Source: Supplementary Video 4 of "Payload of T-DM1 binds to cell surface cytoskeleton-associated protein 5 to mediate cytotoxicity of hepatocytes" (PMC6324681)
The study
The authors ask how the antibody-drug conjugate T-DM1 (trastuzumab linked to the microtubule inhibitor DM1) acts on liver cells, using cultured THLE2 human hepatocytes among other lines.

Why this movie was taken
It is one of five live recordings comparing untreated cells with cells given trastuzumab, brentuximab vedotin (a conjugate with a different payload), T-DM1 or α-CD22-DM1. Here cells were incubated with 100 µg/ml T-DM1 at 37°C for 45 min, then rhodamine-conjugated wheat germ agglutinin (WGA; red, a lectin that labels cell-surface glycoproteins) was added for 15 min and the cells were washed twice before recording. Leica SP8 confocal, single panel, 16 frames over 30 min (about 2 min apart if evenly spaced). No clock or scale bar is visible in the frames.

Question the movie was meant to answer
Does the shape or surface of the hepatocytes change during the half hour recorded after this treatment, and if so, how and when?

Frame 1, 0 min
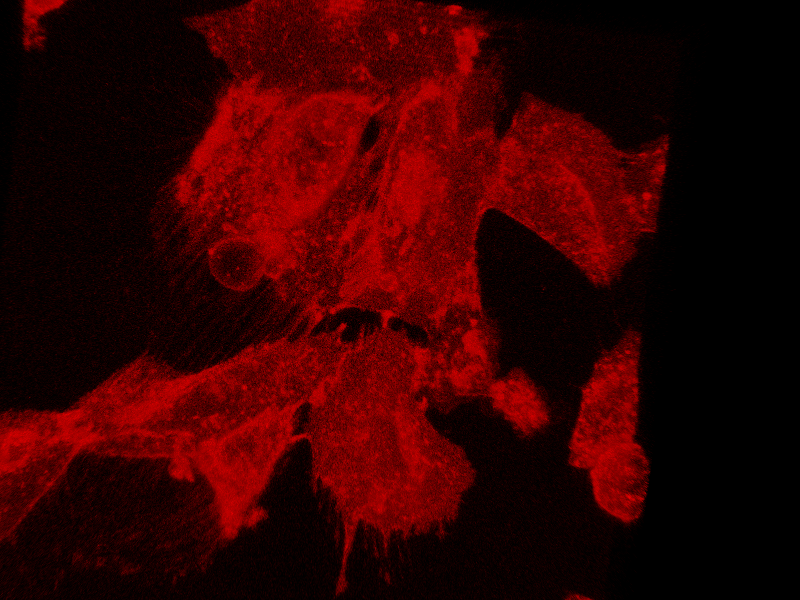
THLE2 hepatocytes are flat, adherent epithelial cells whose shape depends on a membrane held to a contractile actin cortex, on adhesions to the substrate, and on microtubules that help restrain contraction. T-DM1 brings the tubulin poison DM1 to cells through an anti-HER2 antibody; the α-CD22-DM1 comparison asks whether DM1 on an antibody acts without HER2 targeting. In other cells, microtubule loss releases GEF-H1, activating RhoA and myosin contraction, but whether enough DM1 is freed within an hour to do this here is uncertain. Direct damage at the cell surface is another possibility.

The cells have already had about an hour since T-DM1 was added, so this is not a pre-drug baseline. Most remain spread and in contact, with WGA coating their surfaces; its bright puncta could be surface folds or lectin already taken up. One cell carries a large sphere at its margin, with a thin WGA-positive rim around a dim interior, as expected of a bleb: membrane lifted off the cortex and inflated by cytoplasm. Fine parallel strands beyond several edges look like retraction fibres, suggesting these cells once covered more substrate, and gaps bridged by thin strands separate some neighbours. Ordinary migration could also leave these, so drug causation is unproven.

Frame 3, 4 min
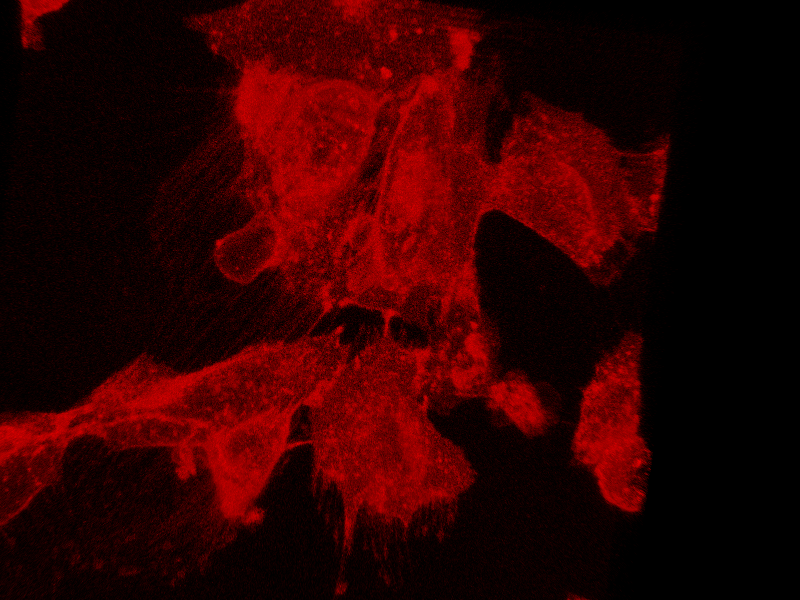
The bleb-bearing hepatocyte is actively contracting. Its free margin draws in toward the cell body by 2 min and further by 4 min, while the side facing its neighbours moves much less. Parallel WGA-positive strands now span ground the cell covered at 0 min, which strengthens the retraction-fibre reading: the membrane sheet withdraws but stays tethered at old adhesion sites. WGA signal intensifies in the withdrawn margin, probably because the same surface is now thicker or folded, since free lectin was washed away.

The bleb stretches from a sphere into a pouch. Its outer tip barely moves as its base follows the cell inward, so the tip is probably tethered rather than freely inflating. A second cell, the compact one between the central group and the far right, is also blebbing: faint thin-rimmed lobes are clear on it at 2 min and have changed position by 4 min. Fibres also become more exposed below the lower central cell, so retraction is not confined to one cell. Actomyosin pull outcompeting adhesion fits this, and RhoA activation after microtubule loss is one possible driver, but neither microtubules nor myosin is labelled.

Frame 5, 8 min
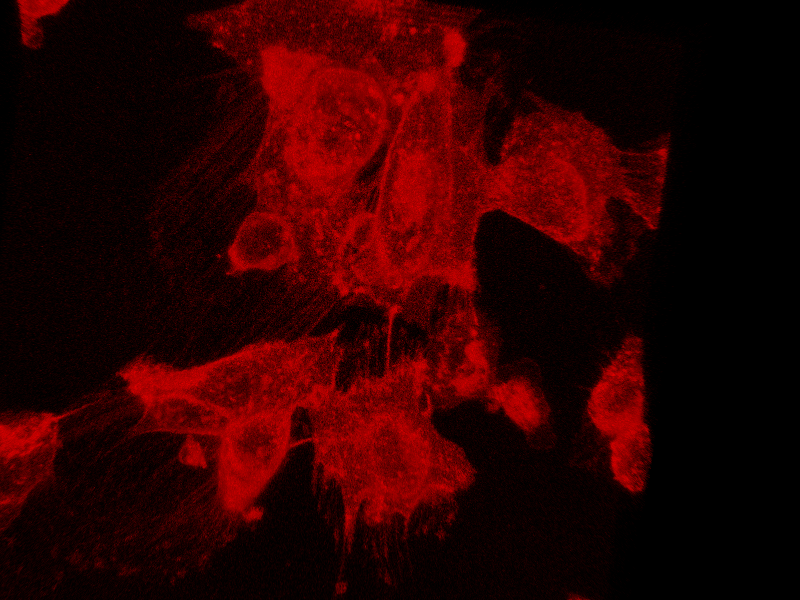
Contraction now spreads across the group, and one cell-cell connection gives way. The bridge from the elongated lower hepatocyte to its neighbour at the far left has narrowed at every time point, to less than half its first width by 6 min. By 8 min both ends have pulled back, leaving one thin strand and a dense, WGA-bright tip. This favours contacts peeling from the sides under tension, with the last part parting quickly and recoiling, over one abrupt failure. A small membrane fragment stays behind as the cell's lower edge withdraws.

The bleb-bearing cell keeps retracting. The bleb's tip, nearly fixed earlier, moves inward and the pouch rounds up, keeping a short pointed tail, so its tether has probably partly yielded. In endothelial cells given microtubule-depolymerising drugs, blebs expand in about 30 s and retract in about 2 min [PMC7339229], so this one's persistence hints at poor cortical recapture.

The central gap widens, spanned by parallel fibres. The right-hand cell lets go at its outer lower corner between 4 and 6 min, opening a fibre-filled notch. Multi-cell retraction fits raised contractility or weakened adhesion. In the recording that file order assigns to untreated cells, edges also withdraw slowly and leave fibres, so withdrawal alone does not point to DM1.

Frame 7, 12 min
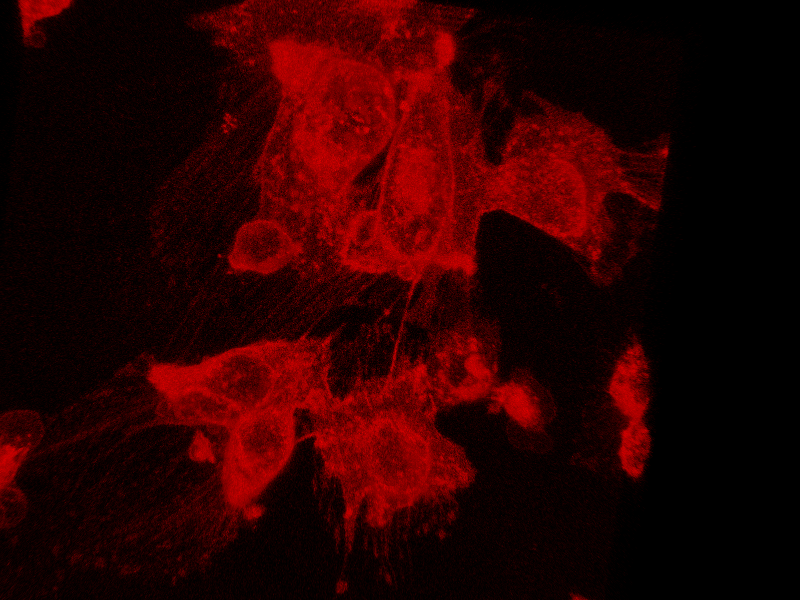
Contraction now gives way to blebbing in another cell. The far-left hepatocyte, which had lost its bridge by 8 min, shows a small bulge at 10 min, and by 12 min its visible part is a dense body between two large, thin-rimmed blebs. Myosin squeezing a less-anchored cell probably raises internal pressure until membrane lifts off the cortex. Early apoptosis or direct membrane injury could look similar. The faint WGA rims suggest existing labelled membrane is spread thin as the blebs inflate, since no free lectin remains.

The compact cell's blebs have new outlines at each time point, consistent with bleb turnover, while the first cell's pouch persists, probably because it remains tethered.

Elsewhere the elongated lower cell's left tip keeps withdrawing, and the upper central cell's lower edge straightens as it retreats, lengthening its tether to the cell below. The cells at the far right also shrink, leaving a faint fibre-marked footprint. The right-hand cell keeps losing ground too: its notch deepens and its outer skirt thins into strands. By contrast the lower right spread cell hardly changes its outline, so the response remains uneven.

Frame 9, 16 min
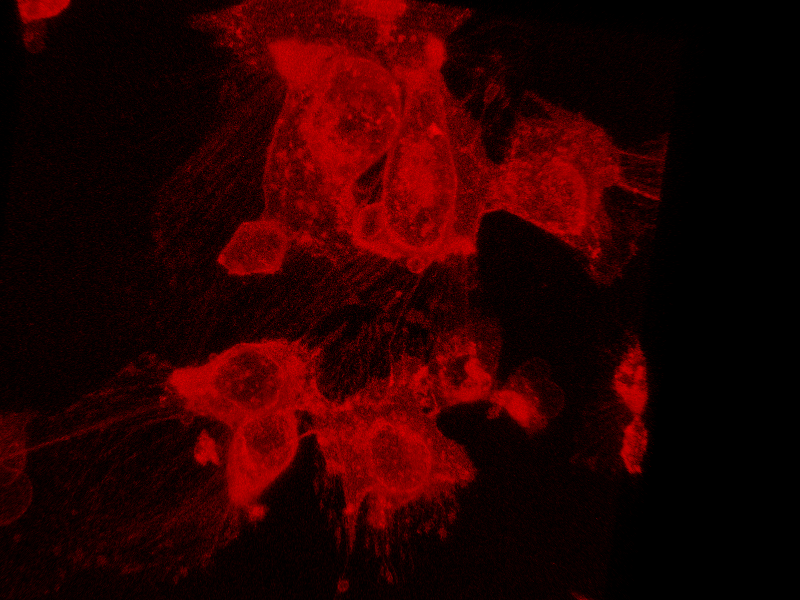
Contraction continues while blebs on two cells keep turning over. The elongated lower hepatocyte draws its left end in again and becomes more compact around its nucleus. The right-hand cell, withdrawing since 6 min, reduces more of its outer skirt to a few taut fibres. The two upper central cells press together along the upper part of their contact, so the slit between them closes from above and leaves a shorter, triangular opening. Their bodies are rounding against each other rather than separating.

A small WGA-rimmed sphere now stands clear of the upper central cell's lower margin, where the long tether attaches. The same ring, at nearly constant size, already lay over this cell's edge at 0 min, so the margin has withdrawn past it. It is probably a stable vesicle or stalled bleb, not a new one. The tether thins, and by 16 min it bends, so it has probably partly detached or been paid out with extra membrane.

The far-left cell's lower bleb almost vanishes at 14 min and is large again at 16 min, and the compact cell's blebs also change outline within two minutes. This suggests active pressure and retraction rather than passive swelling, though actin is unlabelled. The first cell's pouch is round at 14 min but angular by 16 min. Partial deflation with its corners held, or a cortex reassembling beneath it, could explain this.

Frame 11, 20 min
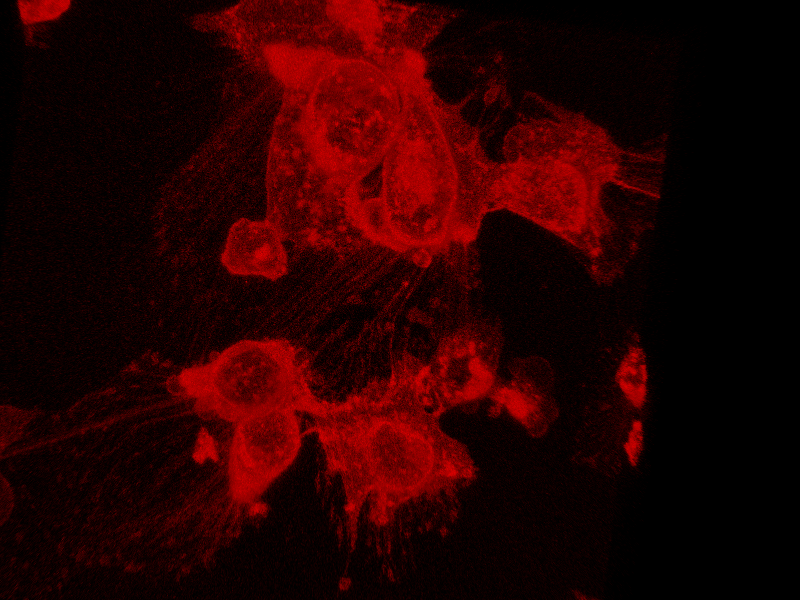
The hepatocytes keep contracting, and the first cell's pouch changes shape without clearly shrinking. Angular at 16 min, it becomes squarer and blunter by 20 min, its rim becomes crinkled, and a WGA-rich mass appears inside from 18 min. A cortex rebuilt under the membrane could pull and wrinkle it this way; modelling of bleb retraction predicts wrinkles when the cortex shortens faster than the membrane [PMC4632591]. The mass may be folded surface or endocytosed membrane. This suggests delayed cortical recapture, held back by the remaining anchors.

The right-hand cell develops a smooth rounded lobe on its inner upper margin by 20 min, possibly a new bleb or a rounding edge. The elongated lower cell puts out its first clear bleb on its right margin at 18 min, and this has largely gone by 20 min. The compact cell's single large bleb gives way to two lobes, and the far-left cell's lower bleb disappears at 18 min and returns at 20 min, further evidence of turnover. The elongated lower cell rounds up around its nucleus, and its link to the right-hand neighbour narrows to a strap that still holds.

The upper central pair draws in its top corner, and the opening between them keeps shrinking.

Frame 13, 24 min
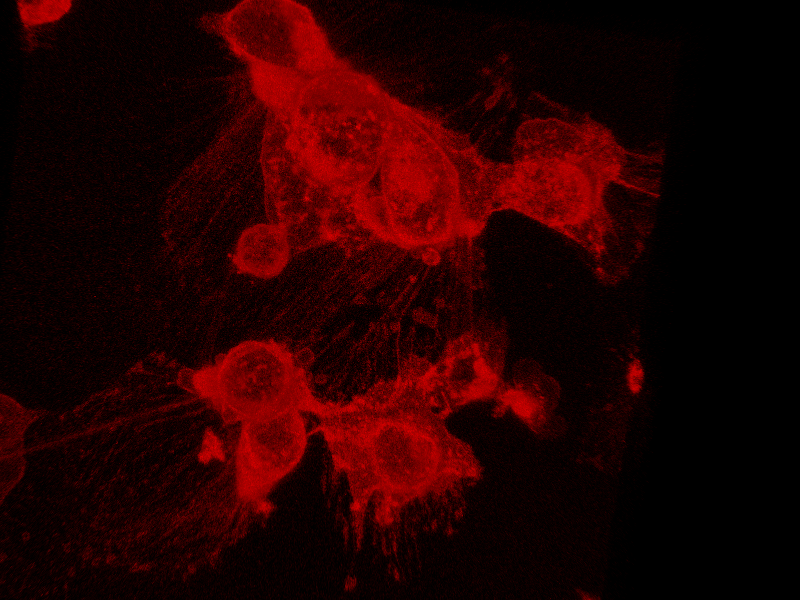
The uppermost hepatocyte abruptly loses its hold on one side. Its right-hand skirt, still spread at 20 min, is gone by 22 min, leaving faint fibres and a straight, taut edge running down into the central pair, and the cell then rounds further. Sudden failure of adhesions under contractile load fits this speed better than gradual crawling. The neighbouring upper central cell shifts down toward its partner and their gap narrows again, probably because the pull from above was released.

The first cell's pouch keeps its corners at 22 min but is a smaller, smooth sphere by 24 min, with WGA spread more evenly through it. Most of its corners have probably let go, so the earlier angular shape may owe more to tethering than I allowed. Its WGA-bright outer point remains in nearly the same place, so that anchor still holds.

Blebbing continues elsewhere: small bulges return beside the elongated lower cell, and the right-hand cell's lobe becomes a clear dome. The far-left cell shows one broad lobe at 22 min, then two at 24 min, meeting where the long strand attaches.

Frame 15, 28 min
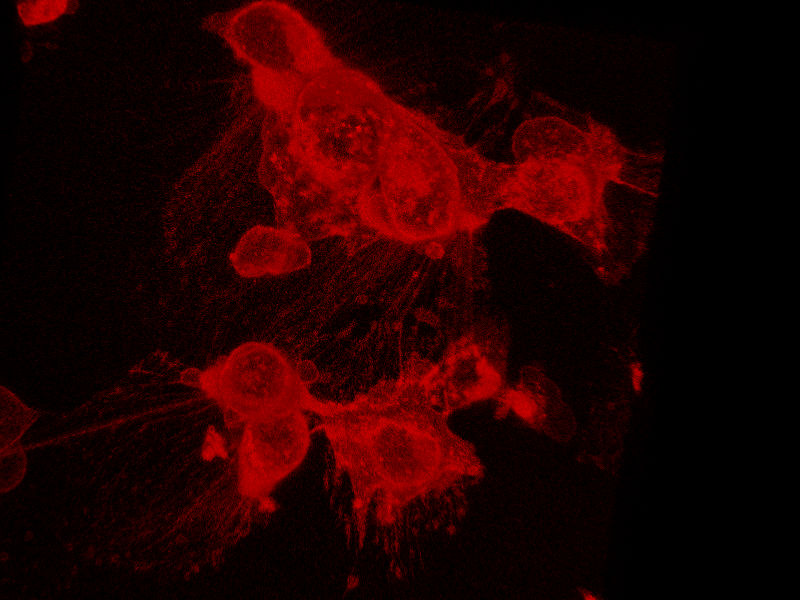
The hepatocytes' wholesale retraction has slowed, and surface blebbing now accounts for most of the change. The upper cells and the lower right spread cell nearly hold their outlines, perhaps because contractile pull and the remaining adhesions have come close to balance.

The first cell's pouch stops shrinking. It broadens toward its parent cell by 26 min and is a smooth, bean-shaped sac by 28 min, while the cell margin above it hollows inward. Fresh cytoplasmic inflow or redistribution of its existing contents could do this, so steady cortical recapture no longer explains it. Its WGA-bright outer point barely moves, so the pouch still swells and shrinks from a fixed end.

The far-left hepatocyte's lower lobe almost disappears at 26 min while the upper one is broad, and it is back by 28 min. The two meet where the long strand attaches, so a tethered or stiffer cortical patch probably divides the bulge. The compact cell's lobes change again, and a bleb enlarges beside the rounded lower cell. This continuing turnover suggests these cells still generate pressure, though early apoptosis remains possible.

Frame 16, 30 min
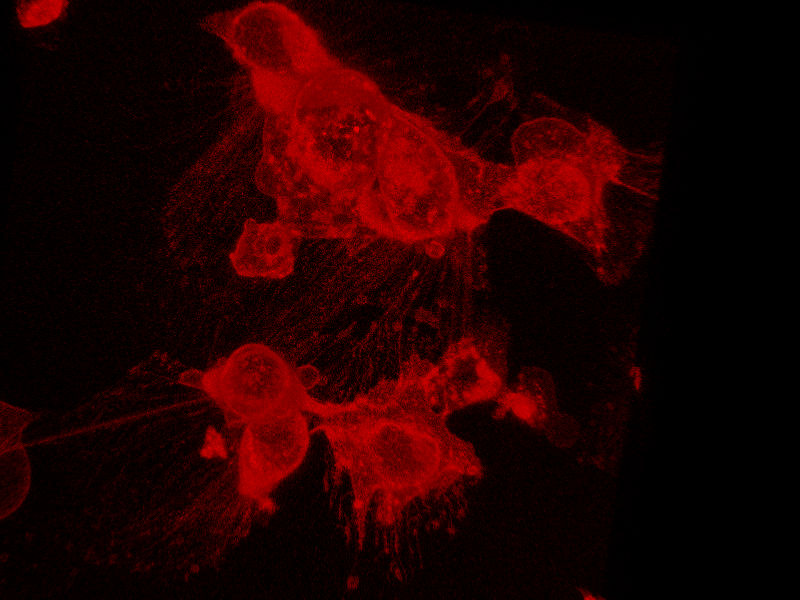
The first cell's pouch collapses again while other blebs expand, so the hepatocytes end the recording with a nearly stable footprint but a restless surface. Smooth at 28 min, the pouch is smaller, angular and crinkled by 30 min, with a stronger WGA rim and a dim round hollow inside, perhaps a fold or vacuole. This second wrinkling fits repeated cycles of cortical reassembly and contraction rather than a single steady retraction. Its outer point still holds.

Its parent cell bulges further along its left margin, possibly taking up displaced cytoplasm. The far-left cell's lower lobe swells as the upper one flattens and turns angular, and the compact cell pushes out a new faint lobe.

Over half an hour, these cells went from spreading loss and broken contacts to mainly blebbing. In endothelial cells, microtubule-depolymerising drugs produce the same order, contraction within 5 min and blebs 2–10 min later [PMC7339229], although some other cell types do not bleb. The companion recordings assigned to untreated, trastuzumab and brentuximab vedotin cells show no such blebbing, whereas the α-CD22-DM1 recording does. That supports a link to the DM1 conjugates, but with one field each it does not prove it, and early apoptosis or membrane injury remains possible.

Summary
Hepatocytes stay flat while adhesions and neighbours resist the pull of their contractile actin cortex, with microtubules helping to restrain that pull. WGA shows the cell surface, so the balance of forces here is inferred from shape. At 0 min, about an hour after T-DM1, most cells are spread and touching, but one already bears a bleb and retraction fibres are present; a second, compact cell is clearly blebbing by 2 min. From 2 to 8 min margins withdraw, leaving fibres at former adhesion sites, the right-hand cell loses its outer lower corner, and the lower left cell-cell bridge narrows steadily to one strand. From 10 to 20 min cells go on contracting and thicken around their nuclei, and blebs appear on further cells. Between 20 and 22 min the uppermost cell abruptly loses its right-hand skirt. After 24 min footprints nearly stabilise while blebs keep changing. This sequence fits contraction outcompeting adhesion, with residual pressure and cortical weakness sustaining blebs. Microtubule-depolymerising drugs cause contraction and then blebbing in endothelial cells through GEF-H1, Rho and ROCK [PMC7339229], so DM1 could do this, but early apoptosis or membrane injury remains possible.

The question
Yes: these cells change markedly within the half hour. The well-labelled footprint falls by roughly a third, mostly between 0 and 22 min. Blebs are present on two cells by 2 min, then appear at the far left by 10–12 min, on the elongated lower cell by 18 min and on the right-hand cell by 20–24 min; they still change at 30 min. The response is uneven, and the lower right cell stays relatively spread. This movie alone has no pre-drug baseline. In the companion recordings, identified by file order, untreated cells also withdraw some edges and leave fibres, but neither they nor trastuzumab- or brentuximab vedotin-treated cells bleb or round up like this; α-CD22-DM1-treated cells do. Rounding with blebbing therefore goes with the DM1 conjugates, and edge withdrawal alone does not. The α-CD22 result suggests that HER2 binding may not be required. WGA labelling and imaging are common to all five, so they are unlikely to be the whole cause, but each condition is one field.

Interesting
First, small WGA-positive rings and beads lie among the retraction fibres in the central gap from 12–16 min and persist at 30 min. They could be migrasomes, which WGA labels more strongly than the fibres themselves [PMC6389894], or fragments of breaking tethers. I am confident they exist but not what they are; TSPAN4 imaging and electron microscopy would distinguish these.

Second, blebs in one field run at different speeds. The far-left cell's lower lobe is large at 16, 20, 24 and 28 min but almost absent at 14, 18, 22 and 26 min, so it turns over in about 4 min or faster, although that cell is cut by the field edge. The first cell's pouch is angular or crinkled at 16–22 min, smooth at 24–28 min and crinkled again at 30 min. A fixed outer anchor may slow its cycle of cortex loss and rebuilding. Confidence is moderate; image LifeAct and myosin at a shorter interval, then add blebbistatin.

Third, ring-like outlines around probable nuclei sharpen by 8–16 min, including in the still-spread lower right cell. Rounding cell bodies could produce them, but WGA also binds nuclear pore proteins, so lectin entering through damaged membrane is possible. Confidence is low; test with a nuclear-envelope marker and an impermeant DNA dye.

